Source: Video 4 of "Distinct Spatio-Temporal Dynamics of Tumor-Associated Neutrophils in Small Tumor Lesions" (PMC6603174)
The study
The authors inject MOPC-EGFP mouse oropharyngeal carcinoma cells into the ear dermis of living, anaesthetised Catchup IVM-red mice, whose neutrophils express tdTomato. They use two-photon microscopy through the intact skin to follow neutrophils in and around small tumors, and test what blocking the chemokine receptor CXCR2 does.

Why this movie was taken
It is part of the analysis of neutrophil migration by tumor compartment. It shows a day 6 tumor in a mouse treated with the oral CXCR2 antagonist AZD5069. Single panel, maximum-intensity projection of a 3D stack. Red: neutrophils, with rainbow-colored track lines (color codes time); green: tumor cells; white: collagen (second harmonic signal); blue: Qtracker, injected to label blood vessels. Red and blue overlap appears magenta. The paper calls the dense tumor cell area intratumoral and the adjacent collagen-rich area, up to 250 µm from the tumor margin, peritumoral. Frame axes are in µm (field about 440 µm across). The printed clock runs from 0:00:00 to 0:13:12 (h:min:s) over 32 frames, about 25 s apart.

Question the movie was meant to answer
How do neutrophils move in the intratumoral and peritumoral compartments, in speed and in path shape?

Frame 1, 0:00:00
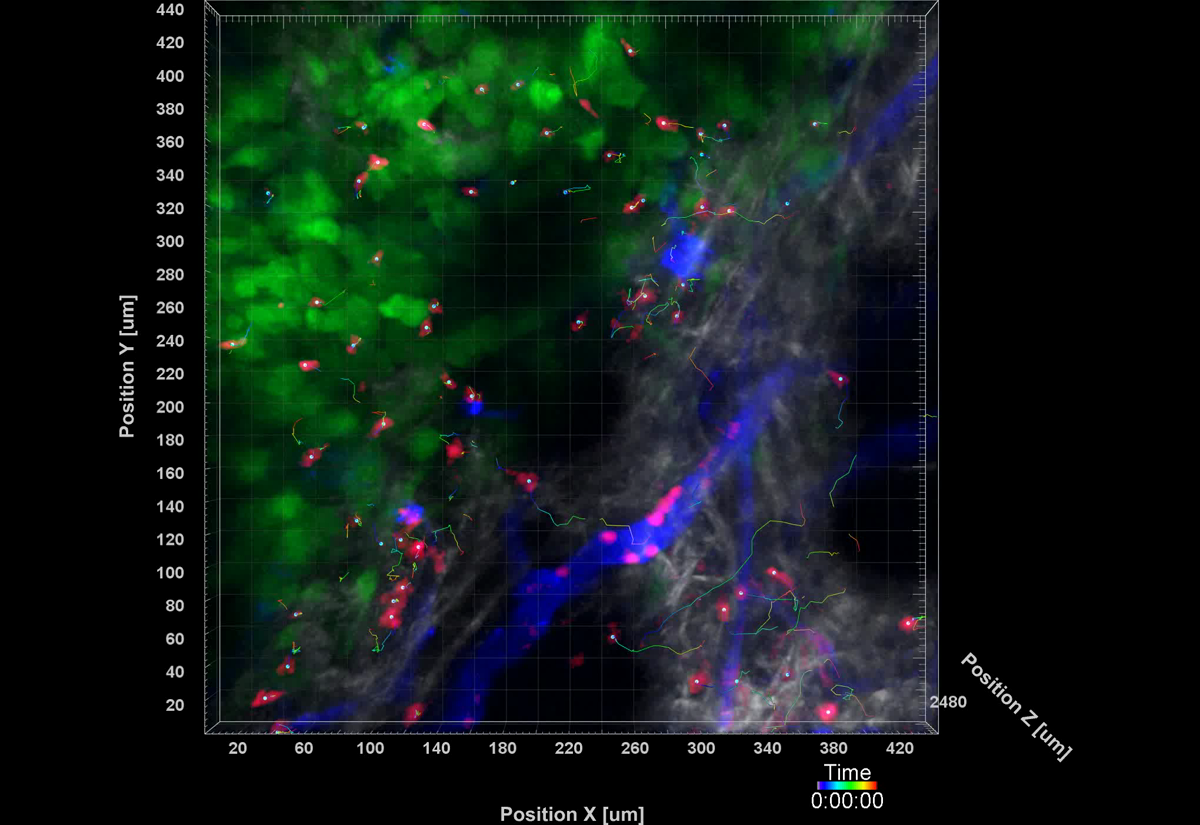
A young oropharyngeal carcinoma, six days after injection into the ear dermis, is growing against its host stroma. EGFP-expressing tumor cells pack into a dense mass with little fibrillar collagen between them, while the adjoining dermis holds collagen bundles and Qtracker-filled vessels. Neutrophils normally leave the blood by rolling, adhering and crossing the wall, mostly in venules, then crawl as amoeboid cells guided by chemoattractants and by the spaces and fibers around them. CXCR2, the receptor for chemokines such as CXCL1 and CXCL2, contributes to both recruitment and guidance. Here AZD5069 blocks it, so the movie probes how neutrophils crawl in each compartment without that input.

tdTomato neutrophils are nonetheless already inside the tumor, scattered mostly singly among its cells, and in the stroma, with a cluster at the lower tumor edge. Blockade has therefore not emptied the tissue, though without a control we cannot judge any reduction. Several rounded neutrophils overlap a wide vessel, probably a venule, and may be adhering inside it; the projection cannot prove that. The tracks are already drawn ahead of the clock: many intratumoral paths are short, whereas several peritumoral ones are long and fairly directed, suggesting that migration differs between compartments. Movement itself remains to be seen.

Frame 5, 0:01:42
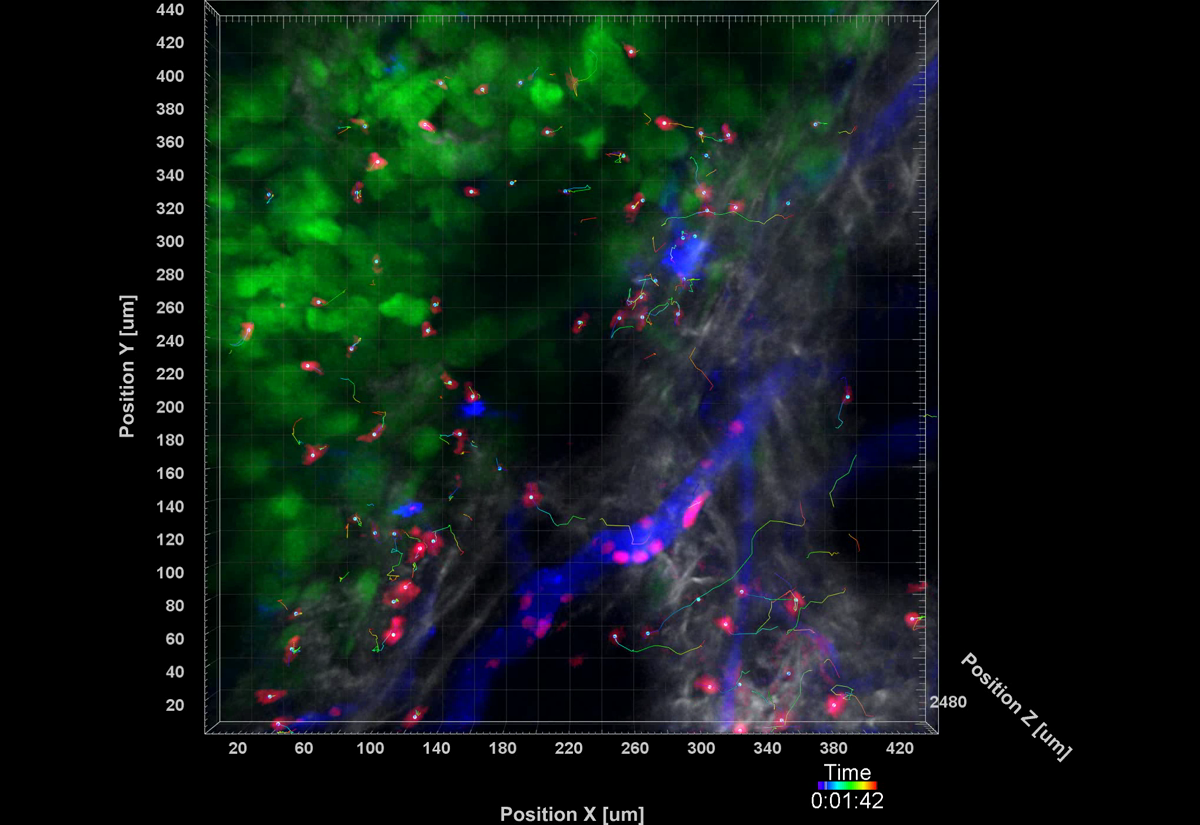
The venule is carrying a steady stream of neutrophils, most of which do not stay: at nearly every 25 s step a different set of rounded cells lines its lumen. My earlier suggestion of adhesion therefore fits few of them, perhaps some near the bend, where bright cells recur but their identity cannot be followed. Most are probably rolling on selectins, a step that does not need CXCR2, whereas chemokine-triggered arrest often does. Blockade could favor rolling without arrest, but skin venules also support rolling normally, and there is no control. A moving cell may be caught in several optical slices, so counts are unreliable.

Outside the blood, migration is far slower. Many intratumoral neutrophils hold their places among the tumor cells, yet one at the far tumor side advances about 14 µm, roughly 8 µm/min, so they are not uniformly immobile. Several stromal neutrophils shift 10 µm or more, while others barely move.

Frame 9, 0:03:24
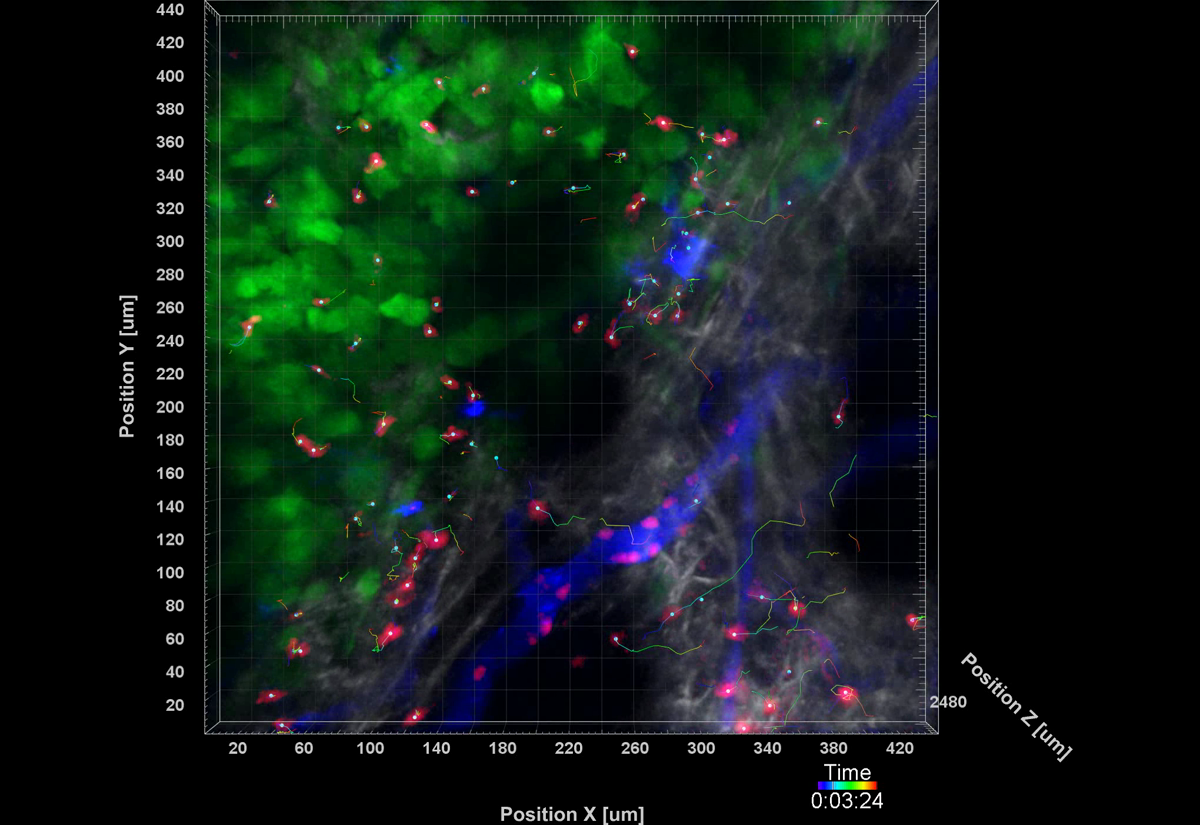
The stromal neutrophils keep crawling despite CXCR2 blockade, so basic actin-driven motility does not require that receptor. Below the venule, one neutrophil travels about 19 µm in 1.7 min (about 11 µm/min) along a fairly straight course. Several neighbours in the collagen cover 8-13 µm, while another hardly moves. Other attractants, such as LTB4 or formyl peptides, may still guide them, or the matrix gaps may simply channel them; the movie cannot separate these.

Inside the tumor, most neutrophils keep their positions among the carcinoma cells. A few shift by about 8 µm or less, which fits physical confinement, retention signals, or both. At the collagen-rich tumor edge, several cells do rearrange.

In the venule, the neutrophil pattern thins, then refills. Over the last step, a similar group near the bend appears displaced by only 3-8 µm, suggesting slow rolling or brief adhesion if these are the same cells. No neutrophil is clearly seen crossing the wall.

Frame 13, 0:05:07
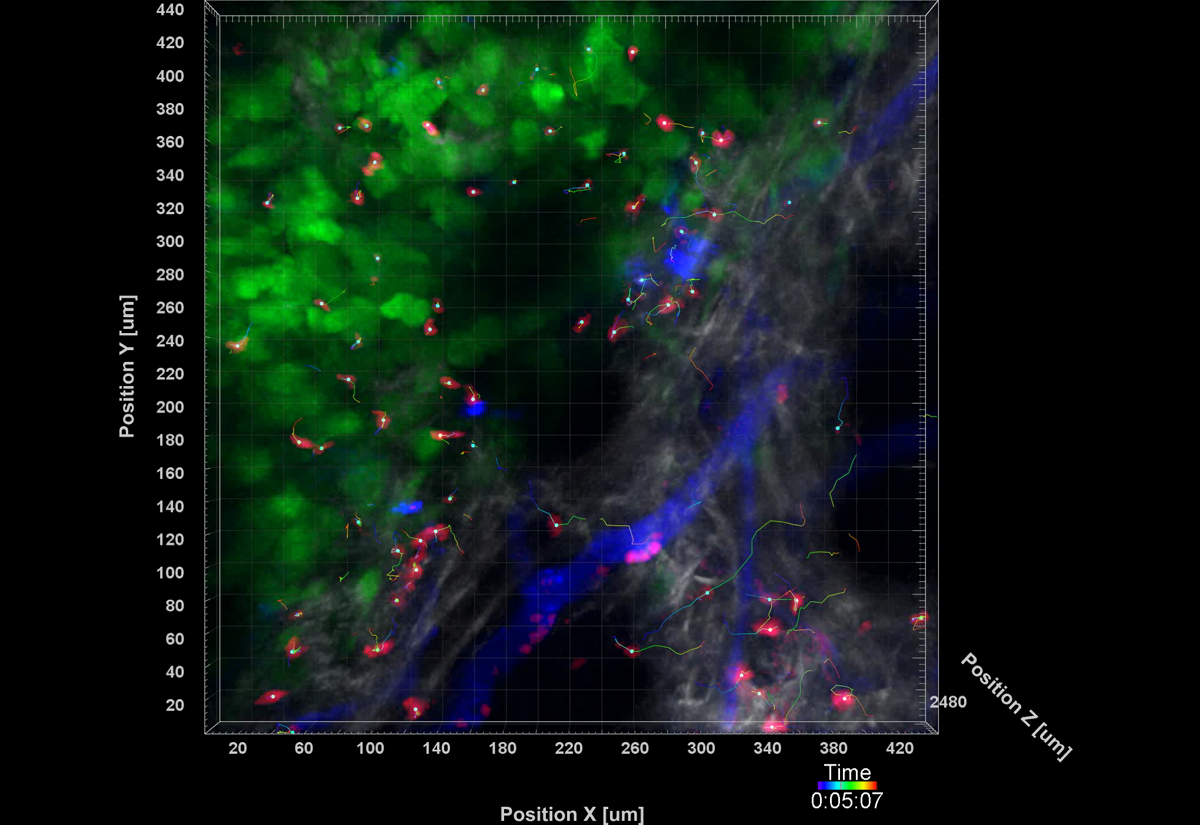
Stromal neutrophils now crawl faster than I estimated earlier, still under CXCR2 blockade. The cell below the venule covers about 25 µm in 1.7 min (roughly 14 µm/min), and another near the thin vessel about 21 µm. A third stays put for over a minute, then stretches and jumps about 9 µm in one step, showing stop-and-go crawling. The two fastest move away from the main tumor mass, and one at the tumor margin heads toward the venule. Straight paths therefore need not mean attraction to the carcinoma; collagen may be guiding them, or other cues.

Most intratumoral neutrophils move under 5 µm, some reshaping in place, which suggests active but confined cells. The one at the far tumor side moves about 13 µm, but back along the curved route it took out, ending about 3 µm from where it began at 0:00:00. It is motile without gaining ground, as if shuttling along one gap between carcinoma cells.

In the venule, the bend empties and then refills, so the group seen there earlier was not firmly arrested. Three cells now line its wall, similar to the preceding step, perhaps rolling slowly or pausing briefly.

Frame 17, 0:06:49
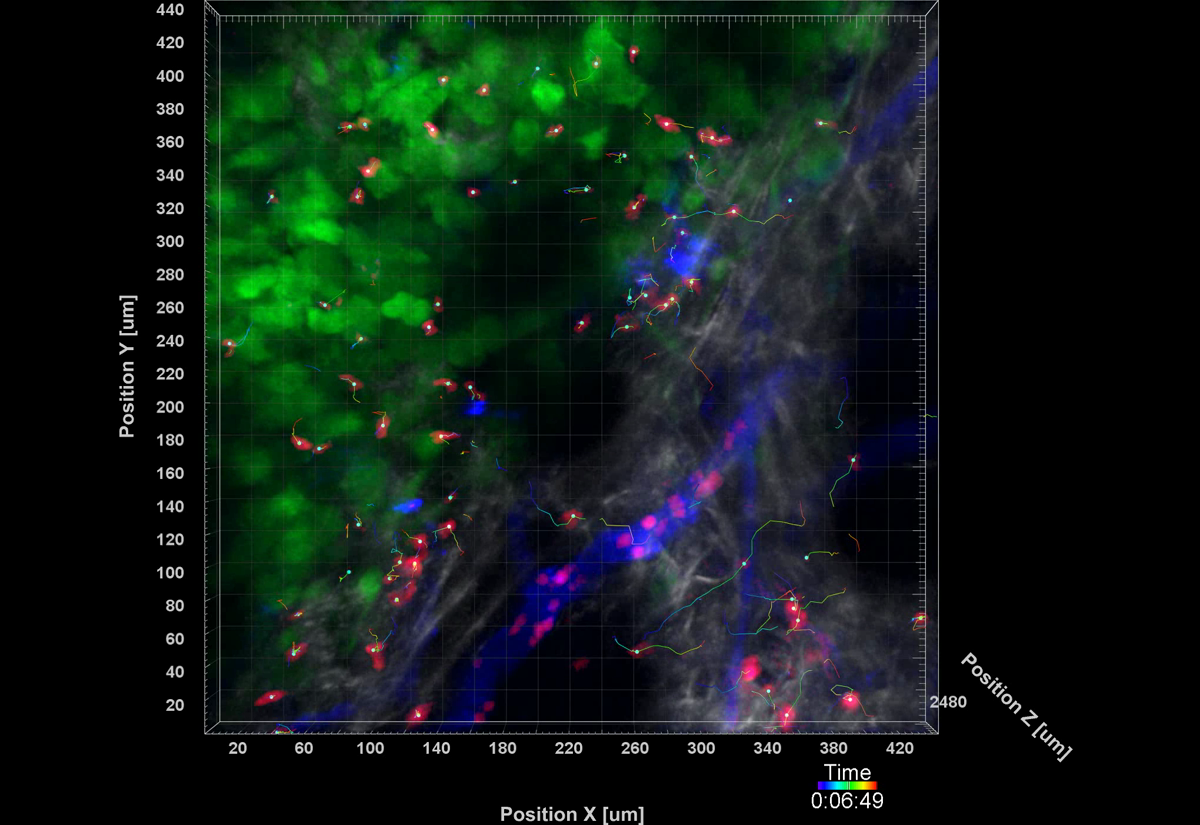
The stromal neutrophils crawl in bursts despite CXCR2 blockade. The tracked cell below the venule accelerates from about 4 to 11 µm per step (roughly 10 to 25 µm/min), holding a straight path up to the thin vessel in projection, while its near neighbour all but stalls. Another pauses for about 50 s beside the venule, then advances 12 µm obliquely toward its bend. Farther out in the collagen, three neutrophils draw together, two of them covering about 14-18 µm. Probably they share an attractant such as LTB4, though common matrix paths could also bring them together; three cells are no swarm.

Among the carcinoma cells, most neutrophils shift less than 7 µm. Even the more mobile one at the far side moves only about 5 µm, so its motility is intermittent. One begins to push a thin front around a neighbouring carcinoma cell: its body dims while a separate spot of tdTomato brightens ahead of it, perhaps its own front passing a narrow gap.

In the venule, neutrophils thin out, then line the wall in a dense wave that persists into the next step. Similar groups recur near the bend, suggesting slow rolling or brief adhesion, but individual identities are uncertain and none clearly exits.

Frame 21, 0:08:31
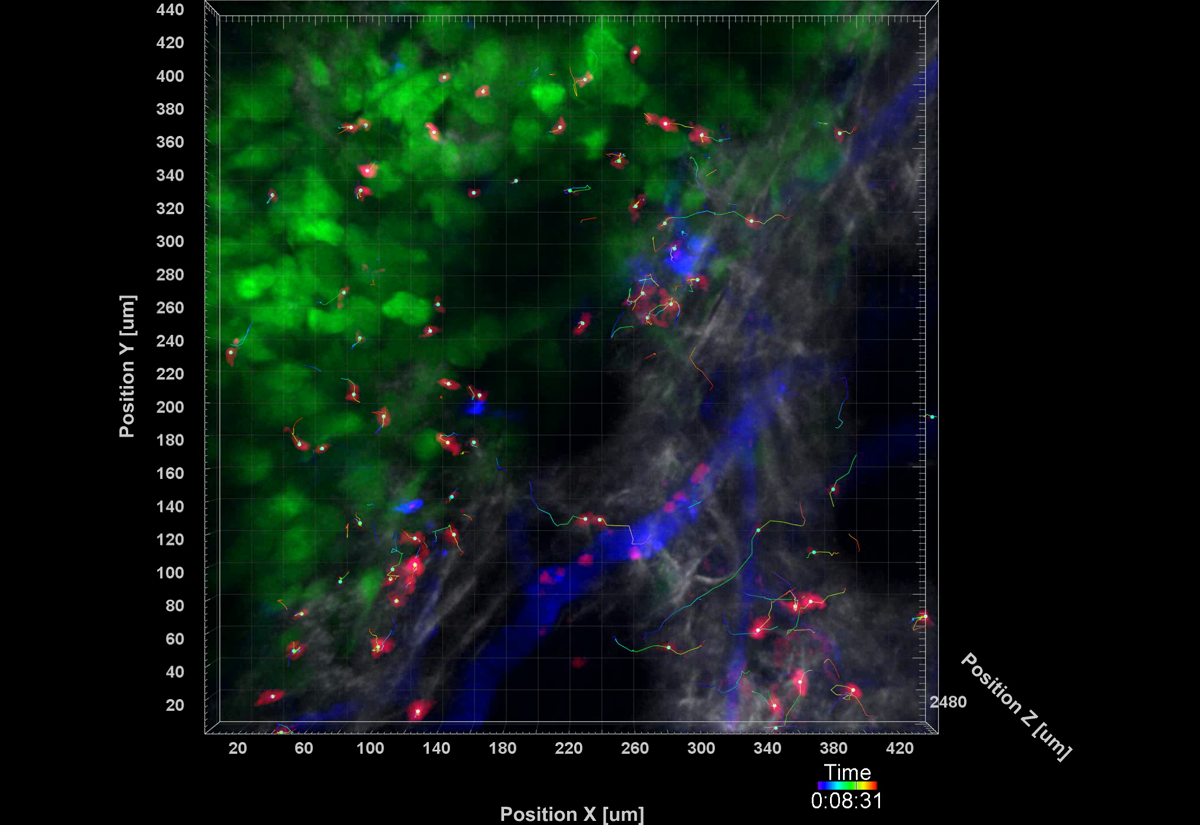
Most neutrophils in the venule are passing through: the dense wave at its wall clears almost completely within about 50 s, leaving the bend nearly empty, then another sparse group appears. Earlier recurrences near the bend therefore show brief stops or successive cells, not lasting arrest.

Stromal neutrophils keep switching between running and pausing under CXCR2 blockade. The tracked cell below the venule bends to follow the thin vessel in projection and slows from about 20 to 4 µm/min, perhaps guided by matrix beside the vessel, while its stalled neighbour resumes and covers 19 µm. Two other collagen-zone cells advance 20-25 µm toward the small cluster, but a cell that had just joined crosses it and stretches out on the side away from the thin vessel, arguing against a stable swarm.

At the tumor edge, neutrophils gather into a ring about 25 µm wide beside a Qtracker-filled patch, possibly around a cell or debris. Within the tumor, most still shift under 6 µm. In one, tdTomato finishes draining from the old position as it fills a new one about 14 µm on, past a carcinoma cell. That is probably a neutrophil squeezing through a gap and pulling its rear after it, though a second cell is possible, so confinement is incomplete.

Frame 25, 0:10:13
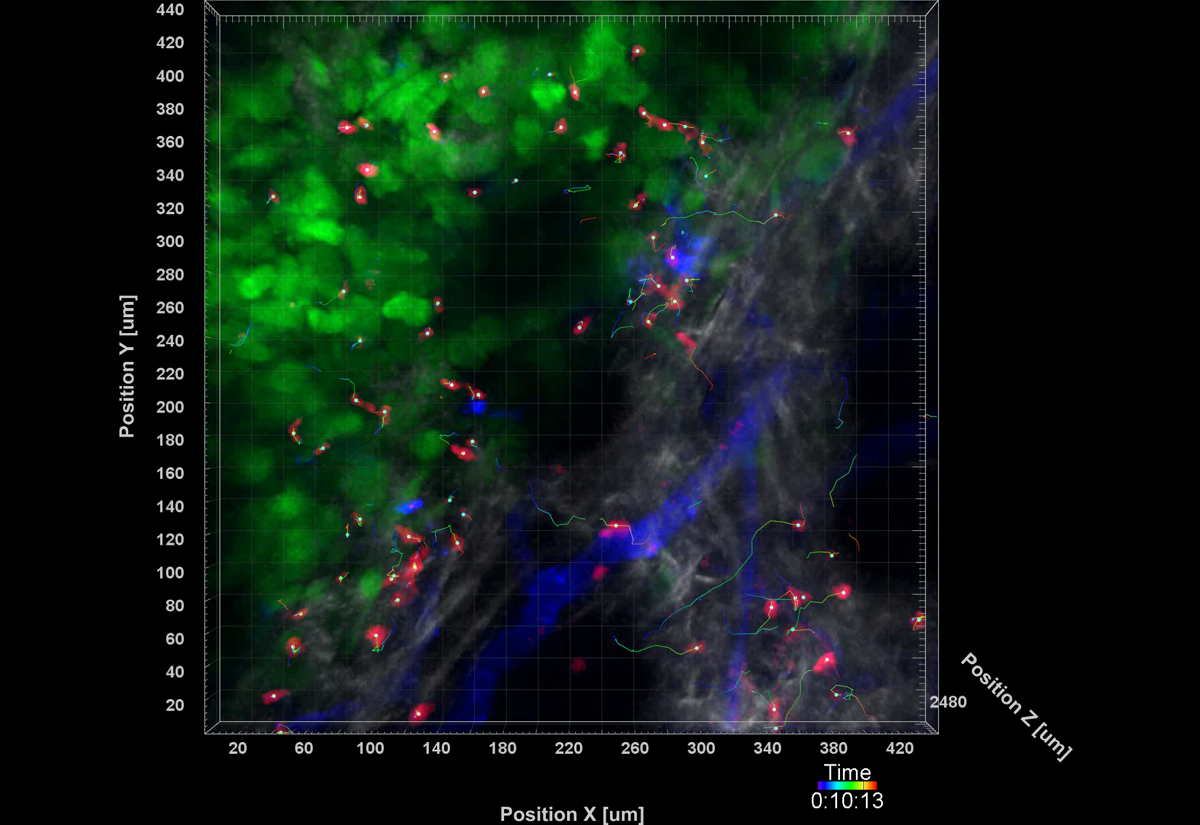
The stroma around the tumor lets neutrophils run, and under CXCR2 blockade they move in different directions rather than converge on one site. The ring at the tumor edge breaks open: one member stretches and leaves into the collagen, covering about 15 µm in its last 50 s (roughly 18 µm/min), so the ring was a brief contact. The distal cluster exchanges members: the stretched cell pulls about 21 µm away, while another crawls about 16 µm toward those that stay. Contact there is brief for some cells and attractive to others, which fits a weak or short-lived local cue, or shared paths.

The tracked cell below the venule turns away from the thin vessel, covering about 25 µm while slowing from some 22 to 8 µm/min, so any guidance along that vessel was brief. Another stromal neutrophil, after pausing, reaches the venule, if the two lobes marked at 0:08:31 were one stretched cell; it could be crawling outside the wall or re-entering, which the projection cannot separate.

Most intratumoral cells again shift less than 7 µm, with a few reaching about 10 µm. In the venule, a bright signal near the bend recurs for about 50 s and then disappears, again suggesting no lasting arrest.

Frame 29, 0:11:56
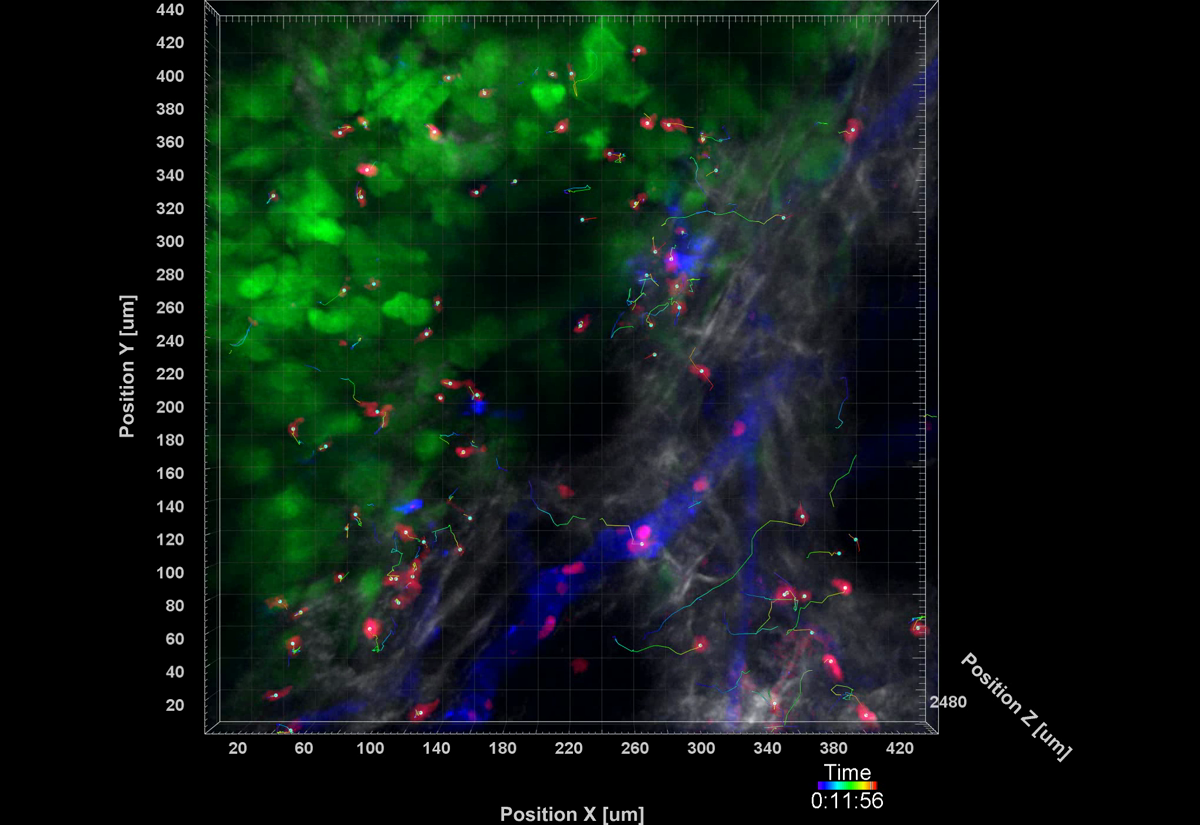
Stromal neutrophils remain out of phase under CXCR2 blockade: some run while earlier runners stall, as expected if cell-intrinsic switching or local matrix sets their pace. The neutrophil that left the tumor-edge ring travels about 20 µm through the collagen toward the venule (roughly 12 µm/min), whereas the fast cell once below the venule now covers only about 6 µm. The cell approaching the distal cluster makes contact within about 50 s and stays, so such groups can form again after losing a member. A slow path average therefore mixes running and resting. Most intratumoral neutrophils still shift under 6 µm, although a few reach 10-14 µm.

The stromal neutrophil that reached the venule now has a track extending about 19 µm over the bend. It may be crawling along the wall or entering the vessel, but the track crosses onto the lumen just as a dense wave arrives, so it may have switched to a blood-borne cell.

Inside the venule, that wave fills and thins within about 50 s, but a rounded neutrophil upstream of or beyond the bend recurs within a few µm for about 75 s. If it is one cell, this qualifies my "brief stops": some adhesion probably persists without CXCR2.

